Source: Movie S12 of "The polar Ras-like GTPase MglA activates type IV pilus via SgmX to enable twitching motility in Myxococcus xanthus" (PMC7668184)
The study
The authors label pilin, the subunit of type IV pili, in living cells of this rod-shaped soil bacterium. They film pili and candidate regulatory proteins in different mutants to ask how pilus machines are controlled at the cell poles during twitching motility.

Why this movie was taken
It films pilin and the protein SgmX together in strain RM393. This strain makes a shortened SgmX (SgmX-mimB, lacking the C-terminal part) fused to mCherry, with the GTPase MglA present. It also makes a cysteine variant of pilin (PilA-D71C) beside normal pilin, which is labelled by adding a cysteine-reactive Alexa Fluor 488 dye. Top panel: labelled pilin. Bottom panel: SgmX-mimB-mCherry, same field. Both are greyscale TIRF images. According to the methods, cells for pilus labelling lie on glass coated with carboxymethylcellulose. One frame every 2 s; the printed clock runs from 0 to 88 s (the legend says 2 min). Scale bar 3 µm according to the movie legend (the related figure legend gives 2 µm).

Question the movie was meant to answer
Where in the cell are labelled pilin, pilus filaments and the shortened SgmX found, and does this change over time?

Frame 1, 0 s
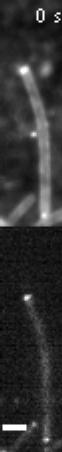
Myxococcus pulls itself along with type IV pili: a machine spanning the envelope at the pole polymerises pilin from an inner-membrane pool, then depolymerises the filament, returning its subunits and dragging the cell toward wherever the tip is attached. From other work, machine components sit at both poles, but pili normally form at only one, the leading pole. MglA in its GTP-bound form binds SgmX and promotes its clustering there to activate them, and switching poles reverses the cell [PMC7519303]. SgmX binds MglA through its C-terminal repeats, while its N-terminal repeats activate pili [PMC11580455]. This movie therefore probes whether SgmX without its C-terminal part still finds a pole, and whether pili form where it sits.

At the start, the truncated SgmX is already unequally distributed, with a strong cluster at the free pole, a weaker one at the pole touching neighbouring cells, and a faint remainder along the body. Labelled pilin lines the whole cell, as expected for a large envelope pool, and is most concentrated at the same free pole, with a smaller focus opposite. That cell end is therefore probably the more active one, but no definite filament is visible, only faint haze ahead of the pole, so activity is unproven. A bright pilin spot beside the cell body and a larger, curved pilin body beside the free pole have no clear SgmX counterpart; both may be shed pilus material.

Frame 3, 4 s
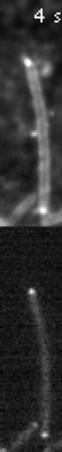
The cell is moving with its free pole in front. Both polar clusters of truncated SgmX shift the same way by roughly a quarter of a scale bar in 4 s, so the whole rod is translocating rather than just bending, while its front end also swings and straightens. The larger SgmX cluster therefore marks the leading pole, supporting the earlier inference.

Pilin haze spreads to one side of that pole at 2 s, then becomes short, faint projections ahead of it at 4 s. These are probably moving pili that are blurred together, and their retraction is the likely source of pull; no single filament can be followed from extension to retraction, and gliding is not excluded.

The lagging pole's pilin focus brightens by 2 s and stays bright, and its SgmX cluster remains, so the truncated protein is not confined to one pole. The spot beside the body stays put as the cell slides past, supporting surface-bound pilin.

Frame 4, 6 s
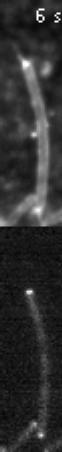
The leading pole now carries a definite pilus: a thin pilin filament, roughly an eighth of the cell's length, projects ahead of the larger truncated-SgmX cluster. Its appearance within 2 s, where there were only short, hazy projections before, probably reflects extension, although an existing pilus swinging into the thin illuminated layer would look similar. This strengthens the case that the machine at this pole is active, and shows that a pilus can be present where SgmX lacking its C-terminal part accumulates.

Forward progress has nearly stopped, since neither SgmX cluster advances. Instead, both ends shift to the same side and the rod bows, its lagging end coming closer to the neighbouring cell. A pilus that is extending or not yet anchored would not pull, which could explain the pause, while contact with neighbours may add drag or sideways force.

The lagging pole keeps both its pilin and SgmX foci, but no filament can be separated there from adjacent cells.

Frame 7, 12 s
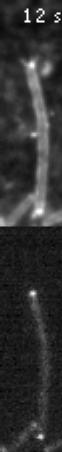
The leading pole seems to be turning over pili quickly without gaining ground. The filament seen at 6 s is gone by 8 s, leaving low haze on that side and a faint projection on the other. By 12 s short, blurred projections splay from both sides of the pole. The lost pilus may have retracted, but the pole never advanced toward it and then swung the opposite way, so retraction under load is unlikely; it could also have left the thin TIRF layer.

Around 10 s both SgmX clusters slip backward by about 2% of cell length, then partly recover by 12 s, while the surface-bound pilin spot and the neighbour's cluster stay put, ruling out drift. Release of elastic strain after a pilus lets go could explain this, as could a brief pull from the lagging pole or neighbours.

Truncated SgmX keeps its stronger cluster in front throughout, so its position persists while visible pili come and go.

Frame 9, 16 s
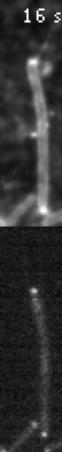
The leading pole again seems to be doing the pulling, and the cell creeps forward. Both truncated-SgmX clusters advance by roughly 2% of cell length over 4 s, about regaining the earlier slip, while the surface-bound pilin spot and the neighbour's cluster stay fixed. The short projections splayed at that pole give way at 14 s to a faint, curved projection on one side. It runs toward a faint patch of pilin that has lain on the surface there since the start, and by 16 s a fainter streak reaches beyond that patch. This could be a pilus extending to it and past it, or surface pilin trails being lit up; retraction was not seen directly, so its link to the advance is inferred.

The lagging pole had a short pilin tail beside its focus at 12 s, gone by 14 s. If this was a pilus, its loss may have released a backward hold, but overlap with neighbouring material is possible. That pole then swings away from the neighbour and the rod straightens, suggesting relaxed strain.

Truncated SgmX stays at both poles, both clusters slightly dimmer, probably from bleaching or focus.

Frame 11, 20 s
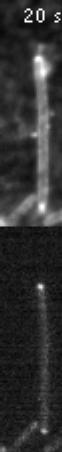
The leading pole is pulled forward and sideways, probably by pili attached on that side. Over 4 s both truncated-SgmX clusters advance by about 2 to 3% of cell length, so the whole rod translocates. The front also swings about 4%, mostly after 18 s, and the rod straightens. The curved pilin body that has lain beside the pole since the start stays almost in place while the pole closes on it, so it is bound to the surface; it is broader than a single pilus and may be a pilus tangle or other shed pilin. By 20 s it merges with the cell flank as a bright patch. Overlap with envelope pilin explains at least part of this brightness, and no pilus shortening is resolved. Elastic straightening could also drive the swing.

The projection now seen ahead of the pole overlaps the faint surface patch of pilin, so it is weak evidence for a working pilus. No SgmX cluster forms at the flank patch, arguing against a new pilus machine there. The leading SgmX cluster brightens again by 18 s, so its earlier dimming was probably focus, not bleaching.

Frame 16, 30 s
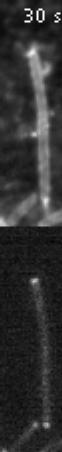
The leading pole advances, pauses, then swings the other way, as expected if pili attached in different directions take turns pulling. Both truncated-SgmX clusters move forward by about 4% of cell length over 10 s, mostly by 24 s, while the surface-bound pilin spot and neighbour's cluster stay fixed. After 26 s the front swings about 4% away from the flank patch and the rod bows. Faint projections splay from the pole by 26 s, one of them over the surface pilin patch, then haze lies on the side the pole turns toward. These are plausible pulling pili, but release of a hold on the flank side could contribute.

The flank patch stays nearly in place and reappears at 30 s as a dimmer, hooked pilin structure beside the cell. This strengthens the case for surface-bound pilin and suggests its earlier brightness was largely overlap, not pilus shortening.

Leading SgmX and pilin foci both broaden across the polar cap by 30 s, perhaps partly from cell tilt. The lagging pole's pilin focus dims from about 24 s, while its SgmX cluster holds roughly its earlier brightness, so there is no sign of a polarity switch.

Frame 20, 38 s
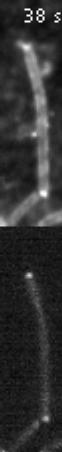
The leading pole resumes pulling, first forward and then sideways. Both truncated-SgmX clusters advance by about 4% of cell length, fastest between 34 and 36 s, so the whole rod translocates while the surface-bound pilin spot stays fixed. By 38 s the front has stopped advancing but swung about 3% farther from the hooked pilin structure, bowing the rod, and a short pilin projection points toward that side. An attached pilus there probably pulls the pole round, although its shortening is not seen.

The lagging pole trails a splayed pilin tail until 34 s. This gives way to a compact, brighter focus at 36 s, just as that end moves forward and against the neighbour's tip. If the tail was pili, their detachment or retraction may have released a brake; overlap or focus could also explain it.

Faint streaks beside the front stay put as the pole passes, so some earlier "projections" were probably surface-bound pili. SgmX remains at both poles, with no polarity switch.

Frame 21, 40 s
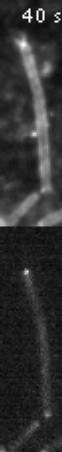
The cell advances again and its rear end breaks contact with the neighbour. Both truncated-SgmX clusters move forward by about 2 to 3% of cell length in 2 s while the surface-bound pilin spot stays fixed, so the whole rod translocates. Short, splayed pilin projections ahead of the leading pole are plausible pulling pili, though no retraction is resolved.

As a gap opens at the neighbour's tip, the lagging pole's compact pilin focus collapses into two weak patches at the edges of the pole. The truncated SgmX there dims in the same step, by about a third, while the front cluster hardly changes. Both losses are too abrupt for bleaching. A tuft of pili may have detached, retracted or spread out just as SgmX left the pole, but a pole tip lifting out of the thin TIRF layer would dim both; pilin along the adjacent shaft does not dim, so the whole rear has not lifted. Overlap with the neighbour may have inflated the earlier brightness.

Truncated SgmX stays at both poles, still stronger in front, but the rear pole has now weakened in pilin and SgmX together.

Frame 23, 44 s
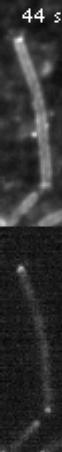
The leading pole pulls the cell forward and sideways in one quick step, then almost stalls. Both truncated-SgmX clusters advance by about 3% of cell length, mostly by 42 s, while the surface-bound pilin spot stays fixed and the gap to the neighbour's tip widens. The front also swings about 4% farther from the hooked pilin structure. The projections splayed at this pole at 40 s give way to a compact pilin cap during the fast step, and faint haze returns on the side it turned toward by 44 s. Retraction of attached pili would explain this sequence, but detachment or blurring is possible.

At the lagging pole, pilin regains a small compact focus at 42 s, then spreads as a band across the cell end, still well below its level at 38 s. Truncated SgmX there also stays about a quarter weaker than before the cell broke contact. The rear pole therefore holds less of both proteins while the cell makes its fastest progress so far, as expected if a pole with less SgmX keeps fewer pili; lasting tilt of that tip remains possible.

Truncated SgmX remains at both poles, with a broader leading cluster and a compact lagging one, so polarity has not switched.

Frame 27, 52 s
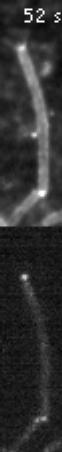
The cell has changed direction: after standing still until 46 s, it backs up with increasing speed. Both truncated-SgmX clusters shift about 6% of cell length toward the former rear by 52 s while the surface-bound pilin spot stays fixed, so the whole rod translocates. Pili at the former lagging pole are a plausible source of pull. Pilin there condenses into a compact focus at 46 s, before contact, and becomes the cell's brightest by 50 to 52 s; a faint pilin bridge toward the neighbour is visible at 44 to 46 s. The neighbour's SgmX-marked tip also moves closer, so pili from either cell, or the neighbour's own movement, could contribute. Contact later adds overlap to the pilin brightness.

Truncated SgmX follows at 48 s, just as the backing begins: the rear cluster brightens by roughly two thirds in 2 s, while still clear of the neighbour, and outshines the front one until 50 s. By 52 s the front is stronger again. This brief change of bias toward the newly pulling pole fits SgmX supporting pili there, although tilt could brighten both proteins.

The old front is not silent. A compact pilin knob stands beside it at 46 s only, perhaps a curled pilus or bundle, and by 50 to 52 s a thin pilin streak extends from it to one side. The two poles may be in a tug-of-war; a true reversal is unproven.

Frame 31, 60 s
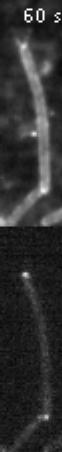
The backward run does not last: the cell stalls by 54 s, then regains ground toward its original front. Both truncated-SgmX clusters advance by about 1 to 1.5% of cell length, mostly between 54 and 56 s, while the surface-bound pilin spot stays fixed. This argues against a true polarity reversal and favours a brief tug-of-war or a pull by the neighbour.

The front pole now shows one of the clearest filaments of the movie. At 54 s a thin, straight pilus, at least an eighth of the cell's length, reaches out to the side away from the hooked pilin structure and leaves the field; it is still faintly present at 56 s, as the cell turns forward again, and gone by 58 s. A tuft follows, resolved at 60 s as two short diverging projections. These pili plausibly hold the pole and then pull it, though no shortening is resolved.

The rear pole's pilin focus is intense at 54 s, shrinks by 56 s and nearly vanishes at 58 s, leaving faint, frayed streaks, as that end swings sideways with the neighbour's tip still alongside. Pili there may have let go or splayed; a smaller focus returns by 60 s. Truncated SgmX at the rear stays bright throughout, including when the pilin focus is lost. Here SgmX is present without a compact pilin focus, so a pole tilted out of the TIRF layer cannot explain the loss.

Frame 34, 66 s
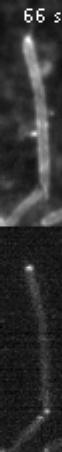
The front pole wins the pull: after barely moving until 64 s, the cell lunges forward by about 4% of its length in 2 s. Both truncated-SgmX clusters take this step while the surface-bound pilin spot and the neighbour's cluster stay fixed, so the cell moves itself rather than being pushed by an advancing neighbour. The front also swings back toward the hooked pilin structure and the rod straightens.

The two diverging projections at the front fade from 62 s as its pilin focus brightens, and a compact cap remains at 66 s. This repeats the sequence at 42 s and fits pili retracting under load, though shortening is not resolved.

The rear pole loses its compact pilin focus and trails a tapering tail well behind its SgmX cluster. This is probably stretched pili whose weakening hold allowed the sudden step; the neighbour's pili could contribute. Truncated SgmX at that pole is slightly weaker after the step and the front cluster is clearly the stronger, so the backward run was not a lasting reversal.

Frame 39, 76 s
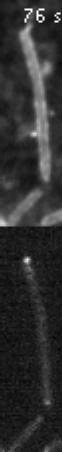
The front pole keeps winning: both truncated-SgmX clusters advance by about 5 to 6% of cell length over 10 s, fastest before 68 s and then steadily, while the surface-bound pilin spot stays fixed. From 70 s a clear pilin projection, probably a pilus or bundle, grows more distinct at this pole as its compact pilin cap fades. Extension would fit, but a filament entering the TIRF layer is possible, and a faint streak was already there at 66 s. Its far end runs under the printed clock, so its length, and whether its tip is anchored, cannot be judged. The front swings slightly away from it, so other, unresolved pili may be pulling.

At the rear, the tapering tail gives way to an intense pilin band at 70 s, which fades as a gap opens beside the neighbour by 74 s. Retraction or recoil of released pili could explain this, with overlap adding brightness. The neighbour's tip seems to follow slightly, then fall back, hinting at a broken tether.

Rear SgmX stays about a quarter weaker than during the tug-of-war, and apart from the brief band so does rear pilin. The pole giving way thus again holds less of both. The band itself appears when SgmX there is at its dimmest, so single frames do not match.

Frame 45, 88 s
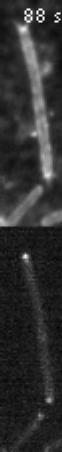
Both poles now carry concentrated pilin, and the cell's advance slows. Both truncated-SgmX clusters move forward by just over 1% of cell length by 78 s, then creep, while the surface-bound pilin spot stays fixed. The rear also swings away from the neighbour and the rod straightens. In that first step the front's projection is reduced to a stub beside a brightening cap. Retraction would fit, but the printed clock hides its far end; from 84 s faint projections splay on its other side.

At the rear, an intense pilin focus appears within 2 s and persists, alternating between a tapering tail, two prongs and a blunt band with side haze. The gap to the neighbour stays open, so overlap cannot explain this focus; the rear probably assembles its own pili, which may resist the advance. By 88 s the neighbour's tip edges closer.

Rear SgmX is still dim at 78 s, then brightens by roughly a third at 80 s and stays up. Pilin and truncated SgmX therefore strengthen together at this pole within a few seconds, pilin slightly first, with no neighbour in contact. Tilt could contribute, but the simplest reading is a bipolar SgmX state that supports pili at both ends, which would explain why the cell nearly stops.

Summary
Type IV pili pull *Myxococcus* along: polar machines build filaments from envelope pilin, then retract them. In other work, MglA-GTP binds SgmX and concentrates it at the leading pole, where it activates pili [PMC7519303]. Here truncated SgmX clustered at both poles throughout, usually more strongly in front. The cell advanced in steps, by nearly 30% of its length in 88 s. The front pole showed thin pili at 6 s and 52 to 56 s and splayed projections at several other times, and the front swung from side to side, as expected if differently attached pili took turns pulling. From 46 to 52 s the cell backed up by about 6% of its length as rear pilin, then rear SgmX, brightened; it regained some ground after 54 s. It lunged forward at 64 to 66 s as pilin projections gave way to a compact cap. From 78 s pilin and then SgmX strengthened again at the rear and the advance nearly stopped, probably because pili there resisted it. Retraction was inferred, never resolved, and the neighbouring cell may also have pulled.

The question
Labelled pilin lines the whole cell and concentrates at the poles. Filaments or short projections appear mainly at the front (6, 52 to 56, 60, 70 to 76 s); the rear shows tails or prongs, most convincingly after 78 s, once the neighbour has separated. Truncated SgmX forms two polar clusters with a faint signal along the body (0, 38, 88 s). Both clusters persist, but the rear one varies: it is weak at 40 to 46 s and 66 to 78 s, when rear pilin is mostly low, and strong at 48 to 64 s and after 80 s, when rear pilin is mostly concentrated. Over tens of seconds pilin at the rear thus goes with SgmX there; frame by frame the match is loose (46, 58, 70 s), and the front shows no such relation. A wild-type-SgmX cell filmed by the same group carries its pilin focus at one pole and switches it on reversal, whereas this cell has both foci together. The answer is clear for SgmX position, but only partial for filaments, because of blur, overlap, the clock over the front late on and fixed pilin patches on the surface. One cell, without an MglA-free control, cannot show what the truncation changes.

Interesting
First, rear pilin and rear SgmX rise and fall together in blocks of 6 to 20 s, including when the neighbour is well clear. Truncated SgmX may set whether a pole can make pili, while another step times each cycle, since the compact pilin focus can vanish with SgmX still bright (58 s). Moderately sure; tilt of the pole tip could dim both proteins at once. Test with a fixed polar marker in a third channel, and in cells lacking the retraction motor PilT.

Second, the brief backward run, with SgmX only briefly stronger at the rear, suggests a tug-of-war between two armed poles, or pulling by the neighbour, rather than a full polarity reversal. In other work, mutants with pili at both poles reverse often without the Frz signal, which was read as such a tug-of-war [PMC7519303]. Moderately sure. Test with isolated cells, polarity markers such as MglB or RomR, and full-length SgmX.

Third, a pilin spot and a hooked pilin structure stayed in place beside the cell as it slid past, with no SgmX cluster. They may be shed or broken pili, which could offer other cells attachment sites. Fairly sure they are surface-bound, unsure of their origin. Test by staining after removing cells, and by asking whether approaching cells' pili catch on them.

